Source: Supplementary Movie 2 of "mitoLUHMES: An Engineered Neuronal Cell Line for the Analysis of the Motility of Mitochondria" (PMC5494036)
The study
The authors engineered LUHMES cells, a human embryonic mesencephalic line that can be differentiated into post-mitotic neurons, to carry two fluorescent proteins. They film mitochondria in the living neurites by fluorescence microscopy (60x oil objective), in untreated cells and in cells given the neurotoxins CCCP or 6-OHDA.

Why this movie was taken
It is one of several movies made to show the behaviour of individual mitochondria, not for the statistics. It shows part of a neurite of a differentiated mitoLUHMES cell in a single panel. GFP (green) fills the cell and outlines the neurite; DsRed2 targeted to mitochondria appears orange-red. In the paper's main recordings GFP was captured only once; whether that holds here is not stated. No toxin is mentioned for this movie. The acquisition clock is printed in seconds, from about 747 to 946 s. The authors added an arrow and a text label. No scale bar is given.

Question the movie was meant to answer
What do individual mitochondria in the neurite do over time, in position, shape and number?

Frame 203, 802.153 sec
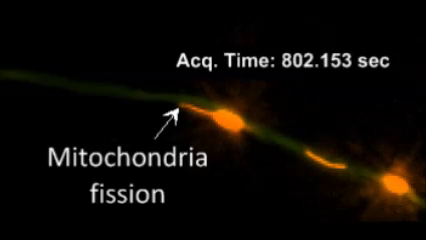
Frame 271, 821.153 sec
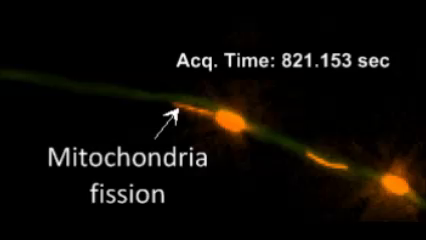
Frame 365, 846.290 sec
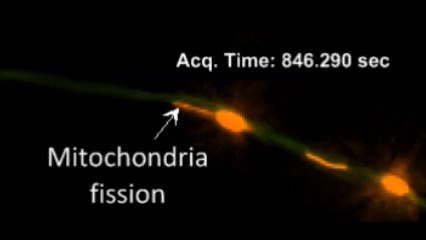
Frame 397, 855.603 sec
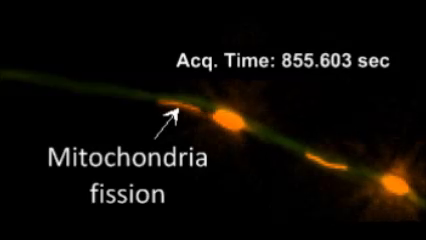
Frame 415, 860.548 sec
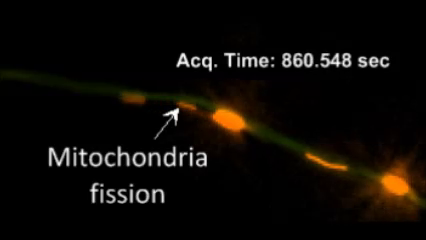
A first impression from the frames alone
The division site is marked by a growing matrix dip long before the strand parts there. Frames: the strand first looks almost even. A dim spot then appears near its middle, deepens to nearly 30% by about 846 s while the strand is held, moves forward with it, and is where the gap opens at about 857 s once movement resumes. Knowledge: Drp1 and ER contacts narrow mitochondria before scission, and tension can promote fission. Inference: slow constriction during a stationary hold, followed by motor tension, would make a pause in transport the preparatory step for a transport-driven cut. A focus tilt is unlikely to travel with the organelle. A junction between two end-to-end organelles could.

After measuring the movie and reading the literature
Dim spot near a mitochondrion's later split fades first
In one filmed event, a paused mitochondrion in a human neurite carried a faint dim spot near where it later split, but the spot mostly faded when the mitochondrion moved off, and dim spots also come and go in another paused mitochondrion without a split there.

What this movie cannot decide comes first. It holds one division, one label and a compressed file. Whether the dim spot is a constriction, and whether the pause or motor pull caused the cut, was not tested. No further division in the four other movies opened repeats the finding (0 of 4).

A long mitochondrion enters the bright body from the right, emerges on the left as a thin strand, holds almost still for about 50 s, then moves on and parts into a fast front piece and a stationary rear piece.

The dim spot is real in the file. It is barely present at first, appears by about frame 225, and lasts to frame 389 in signal summed across the strand. It keeps 22-24 px behind the tip of a 42-43 px strand, and the front piece after the cut is 25-26 px. The match is within 2-4 px, which chance alone would give about one time in five. Its mean depth is twice that of the neighbouring mitochondrion that never divides.

Several measurements go against the claim. The growth to nearly 30% holds only against the mean of both flanks; against the weaker flank there is no trend, and much of the change is one step at frames 349-353. No narrowing is resolved. When motion resumes, the spot halves within 0.6 s and sits at 0.09-0.10 for the last 2 s before the gap. Blurring the last paused profile by the distance travelled leaves 0.23-0.26, so motion blur is not the reason. The strand does not stretch before it parts. A strand being pulled apart at a weak point should thin further there.

In Movie 3 a paused mitochondrion shows deeper dips, up to 0.43, that come and go without division there, and it later loses an end piece without a steady dip at that site. Its contrast is harsher, so depths are not directly comparable. Movie 4's split is saturated; Movies 1 and 6 could not be tested.

The source paper names the fission but reports no dip in the text or figures I looked at. The general biology is known: reversible matrix constrictions precede many divisions in neurons, and many are not followed by one (PMC5472732).

My reading is a mild, reversible matrix unevenness near the later cut. Uneven sampling, or two abutting organelles, together are about as likely.

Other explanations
(1) Sampling, focus tilt or compression unevenness that happens to lie near the cut, about 25%. FOR: the dip sits at a pixel step of the ridge (x=195-196), jumps in steps, a shallower dip sits at the control's own bend, and it fades within one recorded frame of motion, as a place-bound effect would; chance match 21%. AGAINST: it persists after perpendicular, integrated sampling and shifts 3 px with the tip.
(2) Two end-to-end or overlapping organelles that part, about 20%. FOR: the strand passed through a saturated body that could hold another mitochondrion; bright-spot rearrangement and the fading fit sliding overlap. AGAINST: the object entering the body was already roughly 40 px and continuous, and the strand travelled about 17 px as one unit of constant length. The matrix label cannot settle this.
(3) The reader's reading, a pause that prepares a motor-driven cut, about 5%. FOR: the gap opens about 3 s after motion resumes; the front leaves while the rear stays. AGAINST: no stretching (42-43 px throughout) and the dip shallows rather than deepens under supposed pull.

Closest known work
Nearest: PMC5472732 (opened), Cho et al. 2017, rat cortical neurons with DsRed-mito. Same: reversible matrix constrictions in neurites at conserved sites, with division later at one of them; 61.5-81.7% of dividing mitochondria showed them beforehand, while only 54.1-61.3% of mitochondria showing them went on to divide. Differs: many mitochondria, ER and Ca2+ tests. Left as new here: only the timing with a transport pause in one LUHMES event, which is untested.
PMC10998583 (opened in passages): kinesin pulling causes fission through a drawn-out thin tubule, not seen here.
PMC4705540 (opened in passages): fusion and fission between moving and stationary axonal mitochondria in fly larvae; no dip in the passages read.
PMC13364638 (abstract opening only): DRP1 stalls at preconstricted fission sites.

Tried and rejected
Motion blur as the cause of the fading: rejected by blurring the frame-389 profile. Whole-strand bleaching as the cause of the dip: rejected, since strand and control totals are nearly flat. Local narrowing: looked for, not found. A fixed-path sum with one-sided arrow mask gave a dip at x~180 in frames 397-401 that the mask could make; replaced by a fitted ridge with mirrored masking. One script failed on a type error. Movie 6 opened as a further control, but its mitochondria are too small.

